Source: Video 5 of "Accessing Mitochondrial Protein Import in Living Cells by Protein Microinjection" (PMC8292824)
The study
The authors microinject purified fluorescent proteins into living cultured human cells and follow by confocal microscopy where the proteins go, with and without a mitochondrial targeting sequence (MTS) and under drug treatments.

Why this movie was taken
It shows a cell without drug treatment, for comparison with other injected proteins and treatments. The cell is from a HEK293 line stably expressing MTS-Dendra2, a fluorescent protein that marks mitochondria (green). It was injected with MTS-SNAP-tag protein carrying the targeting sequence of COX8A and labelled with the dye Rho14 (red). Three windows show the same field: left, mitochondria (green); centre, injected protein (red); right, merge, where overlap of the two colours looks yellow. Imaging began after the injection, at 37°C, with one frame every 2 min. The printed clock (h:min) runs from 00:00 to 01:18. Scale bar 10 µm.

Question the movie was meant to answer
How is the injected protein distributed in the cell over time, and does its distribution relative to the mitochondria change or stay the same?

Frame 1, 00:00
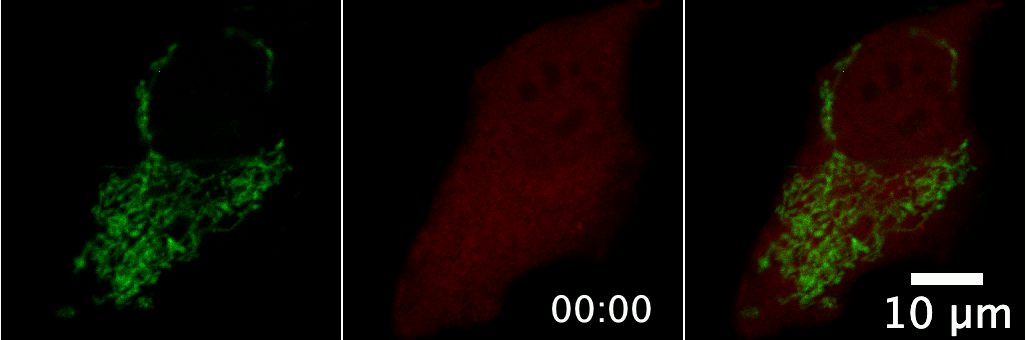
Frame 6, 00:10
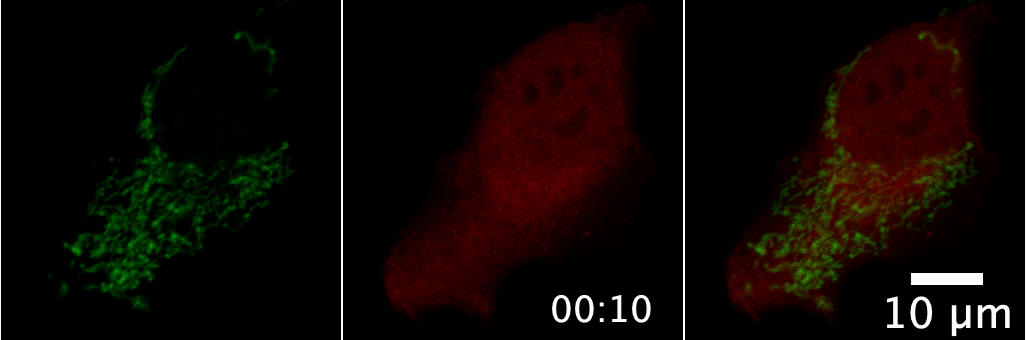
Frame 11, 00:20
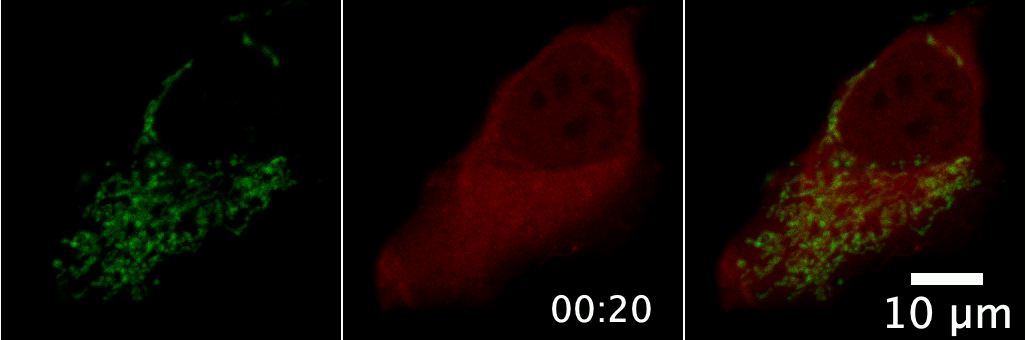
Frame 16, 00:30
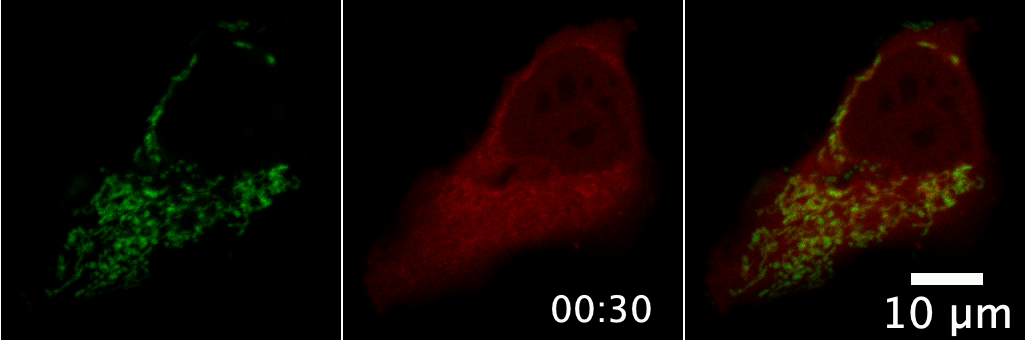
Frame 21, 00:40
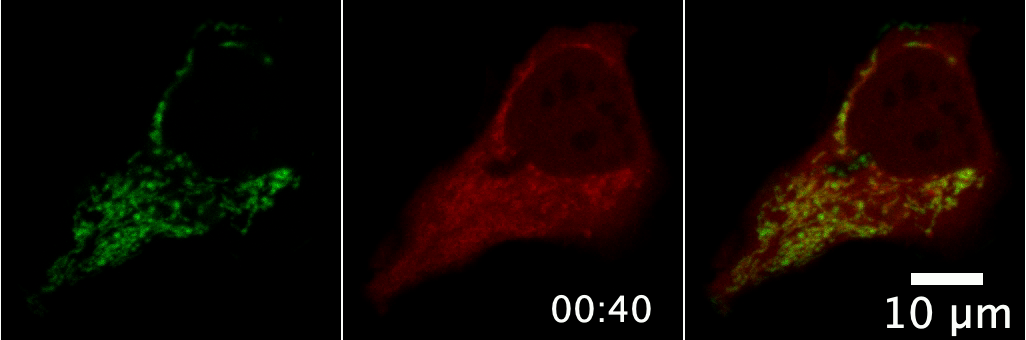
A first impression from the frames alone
Injected precursor leaves the nucleus, or is held in the cytoplasm, before it visibly marks mitochondria. At 00:00-00:10 the nucleus and neighbouring cytoplasm are similarly bright. By 00:20-00:26 the nucleus is clearly darker with a sharp edge, while the cytoplasm is brighter but still mostly smooth; mottling that matches Dendra2 is visible only from about 00:28. Mitochondrial capture alone would put the gain in threads. A diffuse cytoplasmic gain suggests an intermediate state, such as precursor bound to chaperones or to other slowly moving partners, which shifts the nucleus-cytoplasm balance before import. Presequence-binding chaperones are known from other work; their role here is inference. A change in cell height over the cytoplasm, or mitochondria too densely packed to resolve, could give the same picture.

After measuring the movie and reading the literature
Nucleus dims as mitochondria take up injected protein
In one human cell the injected mitochondria-targeted protein faded from the nucleus while mitochondria were already filling, so no separate waiting stage in the cytoplasm is needed, and some nuclear fading also occurs in cells where little or nothing is imported.

The tests that would decide the mechanism (inert co-injected protein, z-stacks, mobility, chaperone inhibitors) cannot be run on these files. What can be tested is order and place, in one cell with five comparison cells.

The nuclear dimming is there. The nucleoplasm brightens to 55 grey levels at 8 min, then fades to 41 at 26 min and about 31 late. Against green-free rim the ratio drops from 1.03 at 10 min to 0.79 at 26 min.

The proposed order fails. Mitochondria begin as dark shadows in the red channel (correlation -0.34, null about 0). They start to fade at 6-8 min, as the nucleus peaks, and are positively marked by 20-22 min. A mitochondrion filling from dark to background looks smooth. In the CHX and puromycin cells mitochondria are marked while the nucleus is still rising (2 of 2). From 10 to 26 min mitochondrial pixels go from 47 to 71, gaps from 47 to 56, and the rim ends unchanged, so the gain sits mainly with mitochondria.

Several measurements count against a tidy story. The rim briefly reaches 57 at 20 min. The red-green correlation also becomes positive in the CCCP cell, so it is not proof of import. Nuclear signal falls about 20% in the SNAP and CCCP cells (2 of 2), so nuclear fading alone is not a sign of draining by mitochondria; the fall here, about 43%, is larger. The cell contracts and nucleolar contrast drifts.

One thing is left over. A drained nucleus should not fall below free cytosol, yet here it reaches about 0.54-0.61. The CCCP cell is low from its first frame; SNAP without the targeting sequence is not. Retention in the cytosol could do this, and precursor binding by chaperones is known biochemically (PMC7617541). But none of the three other importing cells shows it clearly: HeLa is about 1, and puromycin and CHX masks are poor. I give it 14%.

The source paper shows this cell with a darker nucleus at 30 and 60 min (Fig. 3A) and plots mitochondrial signal rising from about 10 min (Fig. 5A). In what I read it does not discuss nuclear loss. Supplementary figure images were not viewed. My limited searches found no paper plotting this loss. Seen: dimming that coincides with mitochondrial filling. Untested: that one causes the other. An expected accompaniment of import, of low interest.

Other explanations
(1) Cytosolic retention on chaperones or slow partners. For: final plateau 52-57 against nucleus 31; brief rim rise to 57; CCCP cell 0.6-0.76 from frame 1; SNAP without MTS at or above 1. Against: 0 of 3 other importing cells clearly show the deficit; it grows after mitochondria are marked; the CCCP ratio is present at once, uses few pixels later (69-369), and low early nuclear level can simply be incomplete nuclear entry, as in the CHX cell (0.80 at 0 min). About 15% as a real side contribution, under 10% as a stage preceding import. (2) Thickness and focus as the cell contracts. For: area falls, nucleolar contrast drifts, thin early cytosol beside the nucleus. Against: nucleoli stay sharp; thickness does not readily reverse mitochondrial contrast, although in CCCP contrast reversed without efficient import. About 55% as contributor, 10-15% as sole cause. (3) Mitochondrial haze in green-free cytosol. For: decline with distance in several late frames, e.g. 49 to 39. Against: no decline in others, e.g. 49, 46, 45, 50 at frame 40; still above the nucleus at 20-30 px. About 35% as contributor. (4) Precursor on ER or nuclear envelope: thin red line by the nucleus where displayed green is near zero; no ER marker, and a Dendra2-poor mitochondrion is possible. About 8%. (5) Bleaching or degradation: main-cell total is stable, but the SNAP control loses about 20% nuclear and 13% cytosolic signal. About 10% as contributor.

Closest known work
Nearest, opened: PMC8292824 (source). Same cell; early mitochondrial filling plotted and the nuclear dimming visible in Fig. 3A. Left as new: only a nucleus/cytosol time course for this one cell and its timing against shadow filling. PMC7617541 (opened in part): precursor retention by Hsc70/Hsp90, MTS-dependent; biochemical, no nucleus/cytosol time course in the passages seen. PMC7993989 (opened in part): yeast precursors gather in the nucleus when import fails; opposite direction, and the one human CCCP cell here shows no nuclear build-up above cytosol. PMC11482626 (opened in part): light-triggered import in human cells; no such nuclear loss in the passages seen. PMC10068336 and PMC11014988 (abstracts only): yeast cytosolic granules and ER-surface route; leads only.

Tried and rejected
Automatic green-free mask: mostly thin lamella, about flat at 31-36 early and 45-48 late; replaced by rim and radial profiles. Nuc/free values in a check include nucleus and were not used. Right-bulk top-quartile values in a check include the printed clock and were not used. Watershed outlines are poor in early frames, leak late in Video 9 and at frame 40 of the main movie, and median and 80th-percentile ratios disagree (main at 30 min 1.13 vs 0.82; CHX at 30 min 1.22 vs 0.70). HeLa early ratio (0.66 at 10 min) has a poor nuclear outline. The late rim peak may include the nucleus-hugging line. A check output was cut off for most of Video 9 and all of Video 4.

